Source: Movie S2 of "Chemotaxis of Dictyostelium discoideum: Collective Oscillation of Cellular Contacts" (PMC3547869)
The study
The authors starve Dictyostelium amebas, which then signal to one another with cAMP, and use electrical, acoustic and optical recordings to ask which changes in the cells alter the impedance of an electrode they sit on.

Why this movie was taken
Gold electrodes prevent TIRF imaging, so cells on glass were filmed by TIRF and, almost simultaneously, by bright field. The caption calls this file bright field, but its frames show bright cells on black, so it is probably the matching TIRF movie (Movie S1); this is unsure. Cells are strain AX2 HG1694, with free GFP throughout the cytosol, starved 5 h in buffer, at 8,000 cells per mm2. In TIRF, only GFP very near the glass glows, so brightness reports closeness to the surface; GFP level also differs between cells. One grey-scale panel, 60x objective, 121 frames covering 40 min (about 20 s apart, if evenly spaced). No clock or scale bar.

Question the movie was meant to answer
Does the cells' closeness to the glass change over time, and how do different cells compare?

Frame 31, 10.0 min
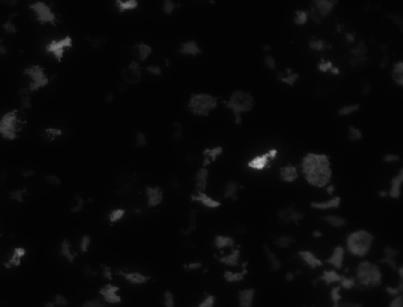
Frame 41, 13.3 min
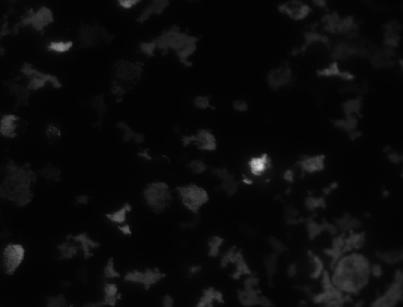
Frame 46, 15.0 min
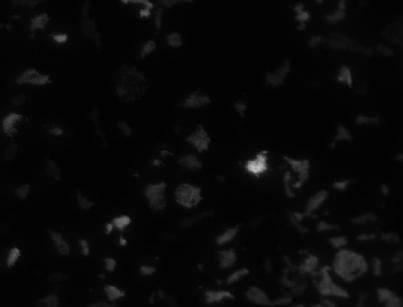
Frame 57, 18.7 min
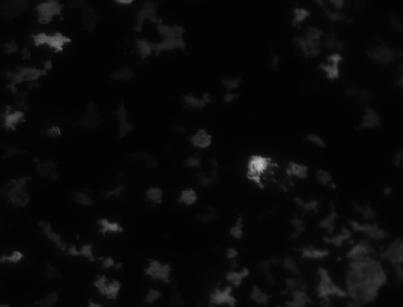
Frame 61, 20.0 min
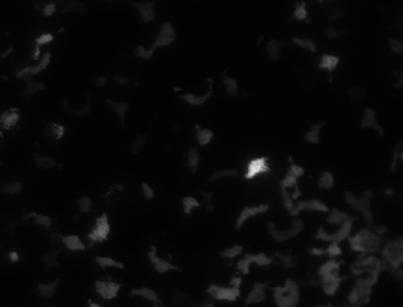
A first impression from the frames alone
A round disc-like contact state appears in quiet periods and often collapses or elongates as the shared burst begins. Seen: at 11.3-12.3 min, before the third burst, several smooth round footprints are spread over the field, not only at lower right. By 13.3-13.7 min the disc right of the brightest cell has become a block and then a strip, and a dim one at upper right has shrunk. Before the fifth burst, dim discs at left and upper left (23.3-24.0 min) turn into a tapered patch and a diagonal strip by 25.0 min. The change is opposite in sign to the majority's spreading at the same time. Counterexamples exist: the large lower-right disc stays wide through the third burst, and the disc pair below centre persists. Inference: the minority that loses contact at each burst may be responsive cells in a different starting state, already fully flattened, so the same signal polarises them and reduces contact. The sign of the response would then depend on prior contact.

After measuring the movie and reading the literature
Flat round cells: no collapse tied to bursts
Some starving amoebae in this film briefly flatten into wide round discs on the glass at any time in the signalling cycle, and these discs shrink no more often when the shared burst begins than in the quiet time between bursts, although their outline tends to become ragged.

The first reader saw starving amoebae lying as round discs on the glass in quiet periods and collapsing when the shared burst begins, and proposed that a cell's response reverses with prior contact. The discs are real. Their confinement to quiet periods and the reversed response are not supported.

The field brightens in seven bursts about 17 frames apart. File s008 is the bright-field view of the same cells. As a footprint becomes a disc, the cell loses bright-field contrast, then regains it, so a disc is a thinly flattened cell. Ordinary spreading also lowers contrast, so discs are not a proven separate state. The 45 disc events, in 33 tracks, show no preferred phase: 22 peaks fall in the later half of the cycle, p=0.87.

The named examples mostly do not show collapse at a burst. The disc beside the brightest cell had already shrunk from 861 to 487 pixels before burst three; only its ragged outline is timed to it. Two discs above centre collapsed in quiet time. The upper-left patch was newly spreading and never round. The left disc does fit the claim.

In the test the reader asked for, wide cells gain less contact in a burst than narrow ones, beyond regression to the mean (slope difference -0.18, interval -0.32 to -0.03). But the widest class stays level; it does not reverse.

A recount changed my own first reading. I had found that 4 of 35 windows shrank at onset against 41 of 73 in quiet, and called it a pause. Those onset windows include discs made by the burst itself. Counting only discs present beforehand, once per cycle, about 6.5 of 19 shrank against 12.2 of 23; with lost tracks counted as shrunk, 8.5 of 21 against 14.2 of 25. So discs shrink no more often at a burst, but a pause is not established. Ragged outlines are commoner at onset (about 8 of 19 against 3.9 of 23), though weakly so at 40 seconds or with a looser definition.

Seen: area, outline, timing and thinning in one field. Untested: why cells flatten, whether a basal actin wave drives it, and whether lack of room to spread explains the level response. No independent field exists among the movies.

The source paper already describes two contact states, contrast loss with spreading, and circularity falling near each spike, as population results. Single Dictyostelium cells that spread round and retract are known. What is left is a modest new case: flattening out of step with the shared bursts.

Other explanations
1. The signal collapses pre-flattened cells, reversing the response (first reader). For: starting area predicts a smaller gain; left disc in burst 5; about 6.5 of 19 pre-burst discs shrink. Against: about 12.2 of 23 quiet discs shrink as well; no reversed sign in the widest class. About 0.1, perhaps true of a few cells.

2. Pure regression to the mean. For: wide footprints shrink in quiet too (slope -0.13). Against: steeper slope in bursts, but the interval comes close to zero (-0.32 to -0.03). About 0.12.

3. The burst actively delays retraction. For: 1-min area ratio 1.0-1.1 against about 0.8 for five definitions, also for discs already wide a minute earlier. Against: those windows include phases 0-1; when discs are defined before the burst and counted once the gap is small, and it is uncertain by 2 min. Not established; about 0.2.

4. Focus, GFP level or compression artefact. Against: neighbours change independently, bright field shows thinning, thresholds are relative to each cell. Below 0.03 for the discs.

5. A basal actin wave or oscillatory mode drives flattening. For: resembles published spreading cycles. Against: rise and fall take similar times and no regular period was shown; no actin marker. Untested.

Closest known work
Nearest: PMC3547869 (source, opened). Same cells; reports collective contact oscillation, two contact states per ameba and loss of bright-field contrast on spreading. Left as new: single-cell disc events, their lack of phase preference, and their fate at bursts.

PMC8666840 (opened by passages): oscillatory Dictyostelium cells spread symmetrically and contract, area changing more than fourfold; such modes occur in cells starved at low density or altered. Same: round spreading then retraction. Differs: no shared bursts; strongly periodic.

PMC6413885 (opened by passages): lowering the network threshold makes cells spread as oscillators. Differs: synthetic perturbation.

PMC2851664 (abstract opening only): circular actin waves on the attached membrane; possible mechanism, untested here.

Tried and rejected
- My claim that a burst pauses disc shrinkage: weakened by the one-window-per-disc, pre-burst count, so withdrawn from the headline.
- First burst/quiet split had no quiet windows; redefined and rerun.
- Fast spread and slow retraction: 5.5 against 6.0 frames, n=28, p=0.23, rejected.
- Phase preference of discs: rejected.
- Thinning unique to discs: not shown; non-round spreading also lowers contrast (0.87, n=141, against 0.82, n=9).
- Brightest cell gave many false disc events and was excluded.
- Loss of tracks: 3 of 38 onset and 2 of 62 quiet windows; counted as shrunk in the worst case.
- Cannot be run here: independent field, actin or cAMP marker, manual check of every disc.

